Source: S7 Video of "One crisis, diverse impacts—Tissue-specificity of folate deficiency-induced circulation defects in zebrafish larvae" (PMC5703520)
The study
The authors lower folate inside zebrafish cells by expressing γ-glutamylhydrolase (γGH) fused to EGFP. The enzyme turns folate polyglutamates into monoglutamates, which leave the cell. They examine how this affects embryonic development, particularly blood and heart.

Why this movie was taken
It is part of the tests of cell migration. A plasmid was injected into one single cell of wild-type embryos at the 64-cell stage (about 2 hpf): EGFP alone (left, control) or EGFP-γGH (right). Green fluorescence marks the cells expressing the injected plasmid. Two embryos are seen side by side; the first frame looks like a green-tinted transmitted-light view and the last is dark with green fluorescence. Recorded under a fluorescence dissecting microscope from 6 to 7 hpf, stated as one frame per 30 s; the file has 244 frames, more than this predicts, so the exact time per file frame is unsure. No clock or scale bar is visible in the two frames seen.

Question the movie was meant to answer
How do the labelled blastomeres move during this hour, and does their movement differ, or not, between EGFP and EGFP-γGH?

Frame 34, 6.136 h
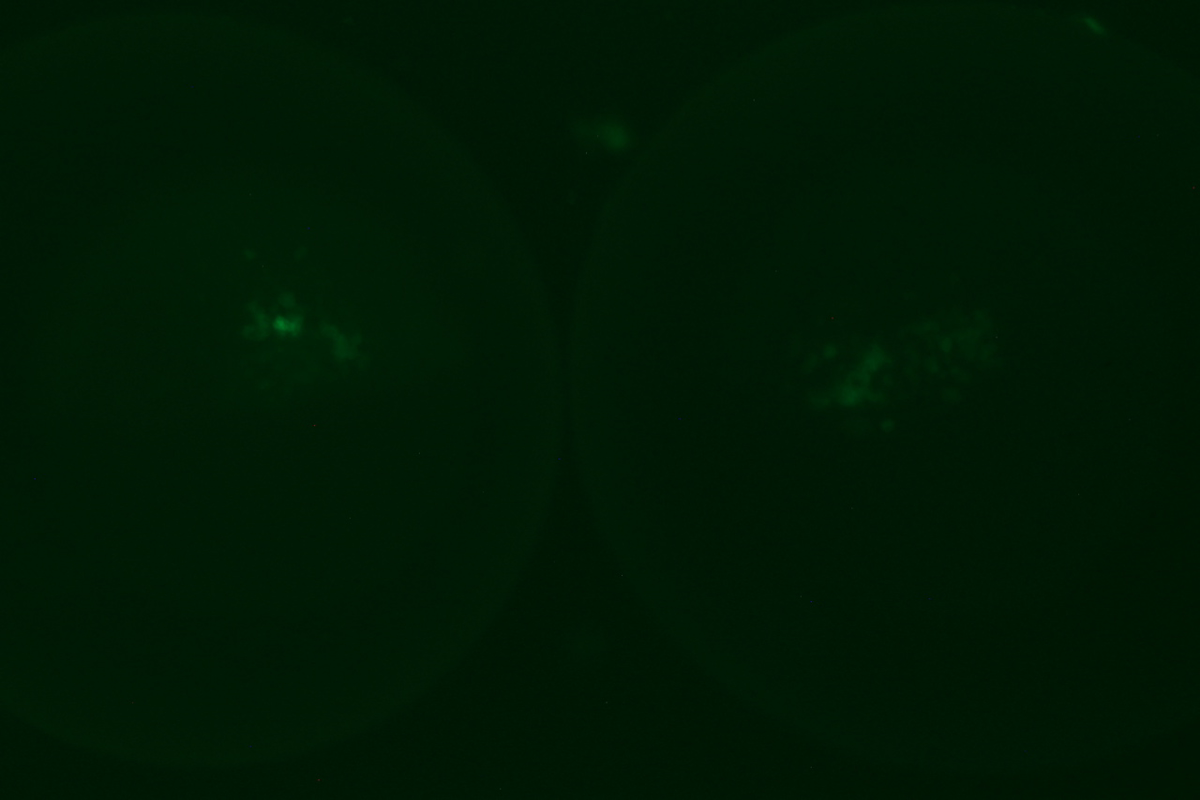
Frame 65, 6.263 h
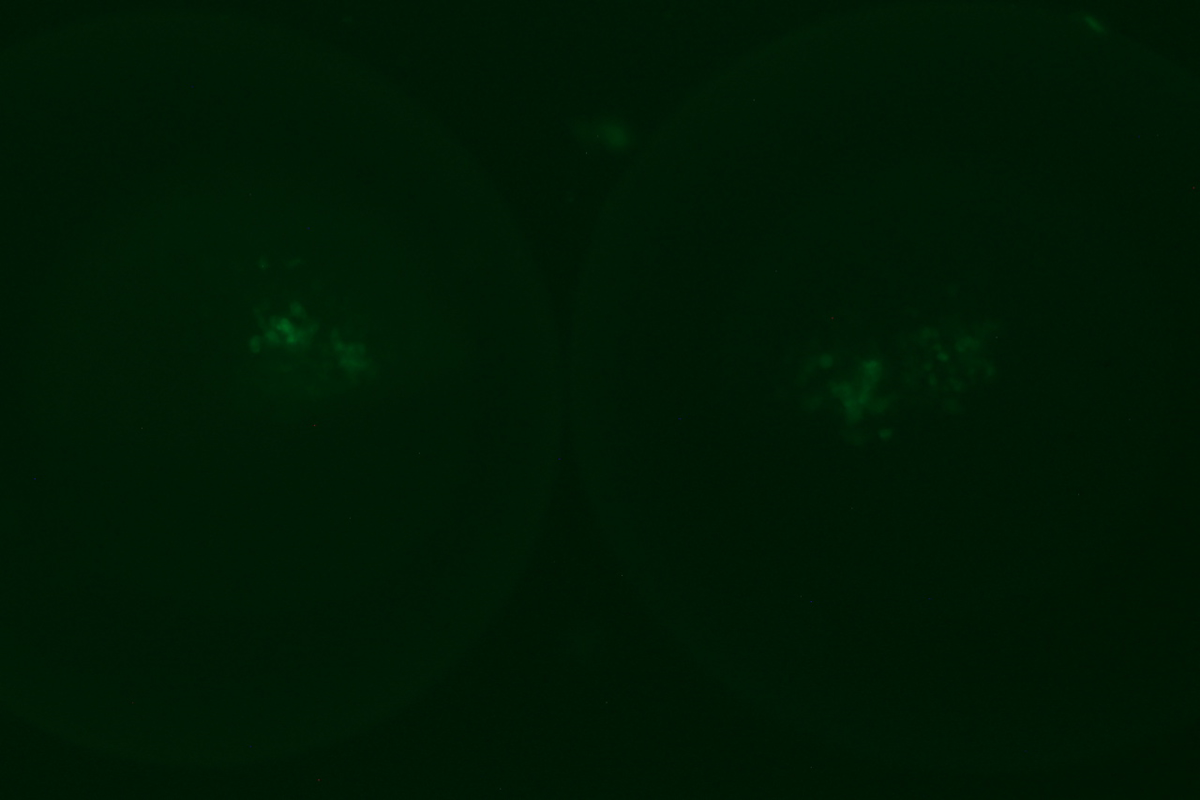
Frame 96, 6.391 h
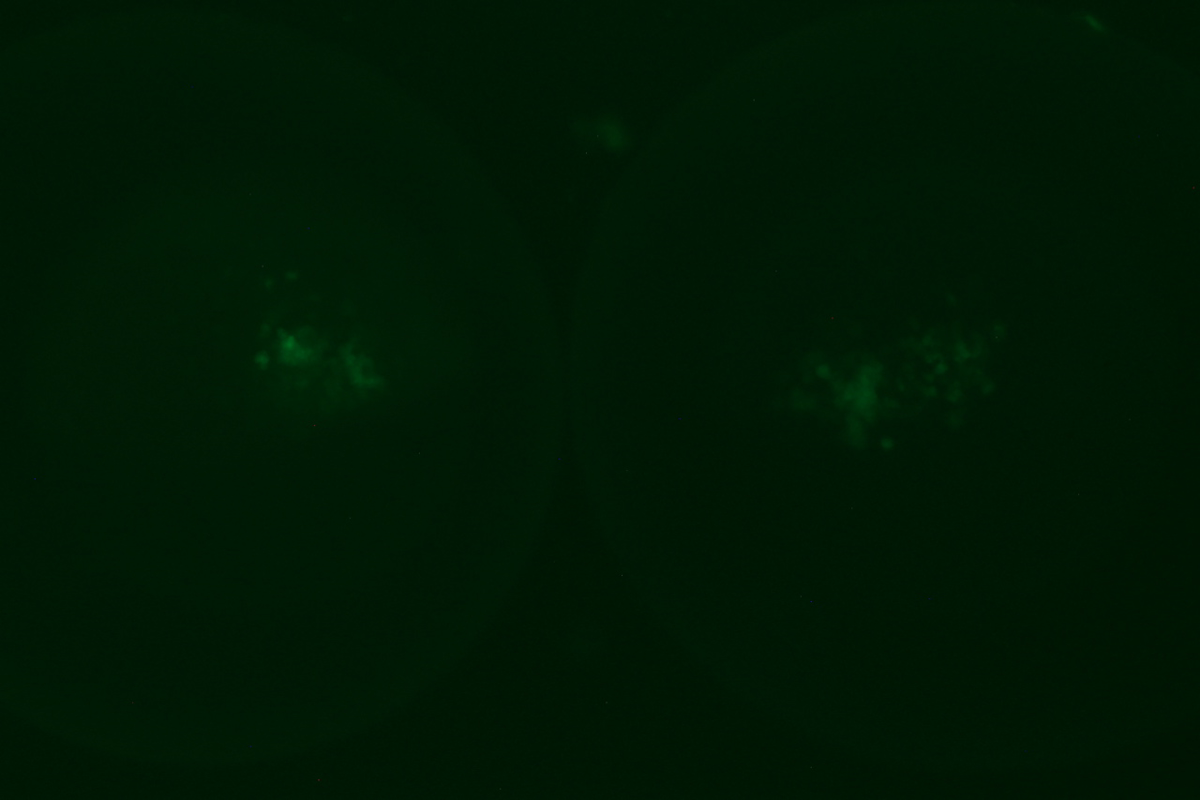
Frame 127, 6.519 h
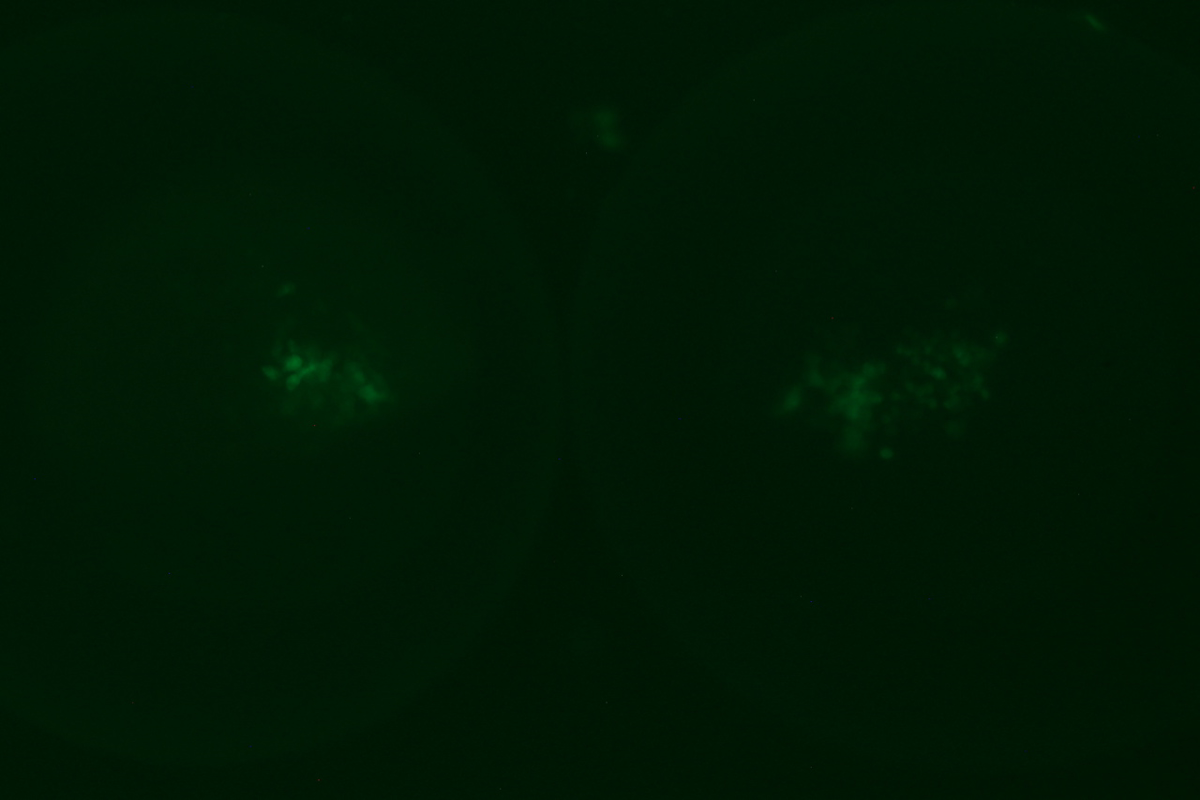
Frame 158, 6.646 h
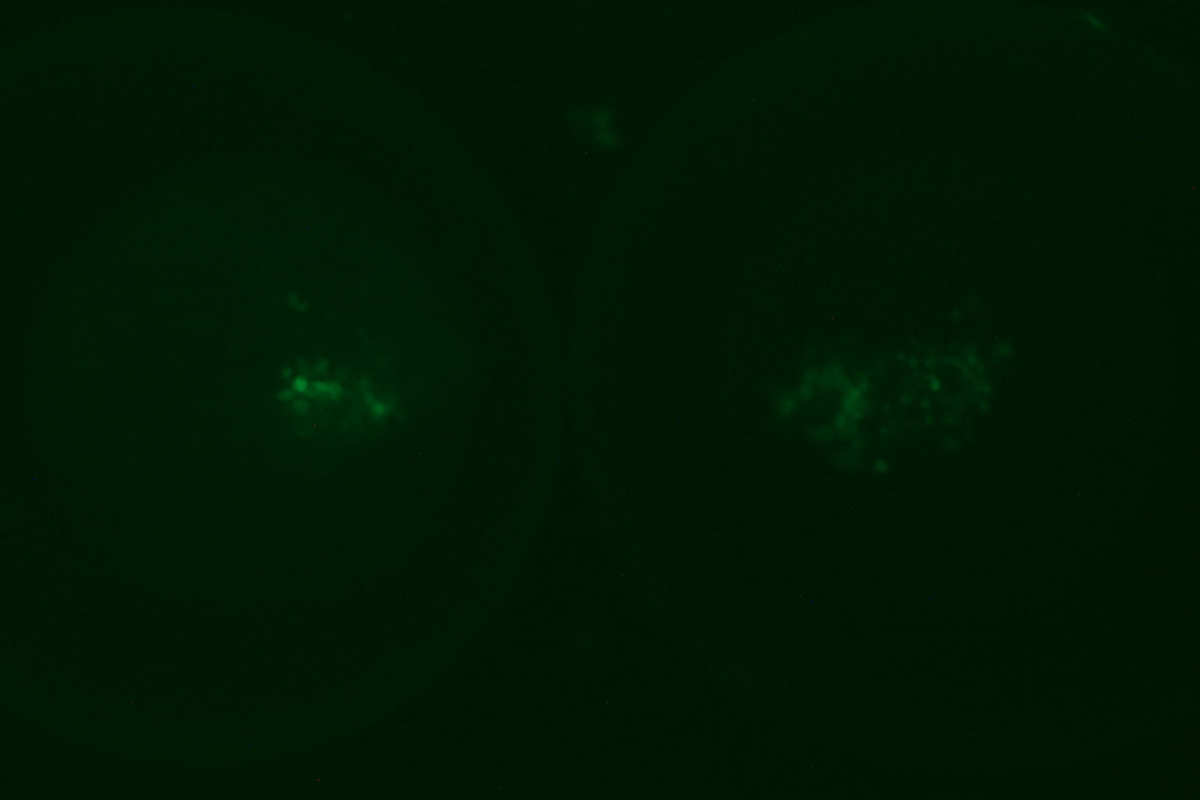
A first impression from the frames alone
The γGH clone spreads sideways while the control clone keeps its width and closes its internal gap. The γGH clone widens from about 265 to 350 µm (frames 34-223, assuming a 1.1 mm chorion), mostly because the near group moves outward while the far group's outer edge hardly shifts. The EGFP core and side group meanwhile close up. Vegetal advance overlaps between the clones, so this change of shape is the clearest difference between them and is not the readout the test was designed for. Inference: the clones may lie at different dorsoventral positions with different convergence, or γGH cells may adhere less to each other or mix more with neighbours. New cells coming into focus or passing detection can add apparent width, but individually followed flank cells also separated.

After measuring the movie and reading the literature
Marked cells fan out in one embryo
In one fish embryo, cells carrying a folate-removing enzyme move apart sideways while creeping down the egg and the control patch in a second embryo does so less or not at all, but with one embryo each and patches at different positions the enzyme cannot be blamed.

The tests that would settle cause could not be run: there is one γGH and one EGFP embryo, no dorsal marker, no visible unlabelled neighbours in the γGH embryo, and no dead-enzyme or rescue movie.

At gastrulation, zebrafish cells spread down over the yolk (epiboly), dive inward at the blastoderm edge, and gather towards the dorsal midline. The first reader saw the γGH clone widen while the control kept its width and closed an internal gap.

The widening is real in this embryo. Thresholded width grows from 167 to 216 px (frames 34-223). All 29 spots followed from frame 20 to 239 give a 14% stretch [4, 25]; the 23 strict ones give 20% [12, 30], and 201 of 253 of their pairs end wider. The tracker recovers synthetic stretches within about 3 points, and a second tracker agrees. New or brighter signal supplies the rest. Nearly the whole clone drifts left (22 of 23 spots), the left third three times as far as the right, so the apparently static right edge is partly a detection effect.

The control is less clear. Its projected width is constant, but it slides about 16° toward the embryo's limb. On a sphere, all 18 spots give +12% [0, 21], the strict 11 give +7.5% [-23, 21], and the 9 most central give -14%. Its two groups do not approach (66 to 68 px); the gap fills with signal. The strict difference between clones is 0.215 [0.04, 0.54], over cells of one pair of embryos.

Position is a serious confound. The clones lie at different longitudes, and γGH cells start astride the blastoderm edge, the bright EGFP cells above theirs. Matching starting height leaves the contrast (+0.24, n=18 against +0.07, n=9), so the edge alone does not explain it. Normal embryos expand sideways ventrally and compress dorsally; the smooth gradient of γGH movement fits such a flow. That is my preferred inference, untested; reduced cohesion from folate loss remains possible.

The paper reports scattered γGH paths and draws diverging tracks, and tabulates speed and distance, restored by 5-CHO-THF or NAC, but not width. The movie probably spans about two hours: one measurable margin strip advances from 58% to 85% of embryo height, and published totals imply about 119 frames per hour.

Useful as a caution about position matching; small as a discovery.

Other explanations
1. γGH/folate loss reduces cohesion or directed migration: about 22%. For: net displacement 71 vs 122 px and direction SD 14° vs 5° (29 vs 18 spots); strict difference excludes zero; contrast survives height matching; the paper reports slower, scattered γGH tracks, with speed and distances restored by 5-CHO-THF or NAC. Against: one embryo each, unmatched longitude, smooth graded fan rather than mixing.
2. Projection or rigid rotation explains the whole contrast: about 13%. For: all-spot sphere intervals overlap. Against: γGH stretch stays 0.26-0.33 under ±12 px errors in centre x or radius.
3. Detection/focus only: about 5%. For: area grows 3-4-fold, left group is blurry, 6 of 29 γGH and 7 of 18 EGFP spots fail the forward-backward check. Against: 201 of 253 strict pairs widen.

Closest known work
Nearest for the phenotype: PMC5703520 (opened; source), scattered directions and shorter distances in γGH clones; widening not measured. Nearest for the mechanism: PMC8481280 (opened), normal ventral M-L expansion and dorsal compaction at 8-10 hpf; no γGH, slightly later. PMC6917746 (opened): position- and layer-dependent movement at 4.5-7 hpf, with internalised cells held back from epiboly; no folate change. PMC3410756 (opened): dhfr morphants have delayed epiboly; no clones. PMC8277299 (opened; same laboratory theme, larval eye): no match for migration, gastrula or epiboly. PMC3798184, PMC8699034 (abstracts only, not opened): adhesion/cohesion and epiboly. Left as new: only the measurement that one γGH clone widens laterally; no new mechanism shown.

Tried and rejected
First template tracker lost sub-pixel fractions; the synthetic control exposed it (15% recovered as 4%), so it was rebuilt; strain and neighbour-retention numbers from checks are not used. The idea that distance from the blastoderm edge alone explains the contrast was weakened by height matching. The idea that the constant EGFP width is only foreshortening is not secure: 9 central EGFP spots give -0.138 on the sphere. Frame doubling: none by odd/even differences. γGH margin not measurable (step fit unstable or caught by the clone), and 2 of 3 EGFP margin strips failed. Intensity-weighted SD of x was rejected as a strain measure because brightness shifts inflate it.

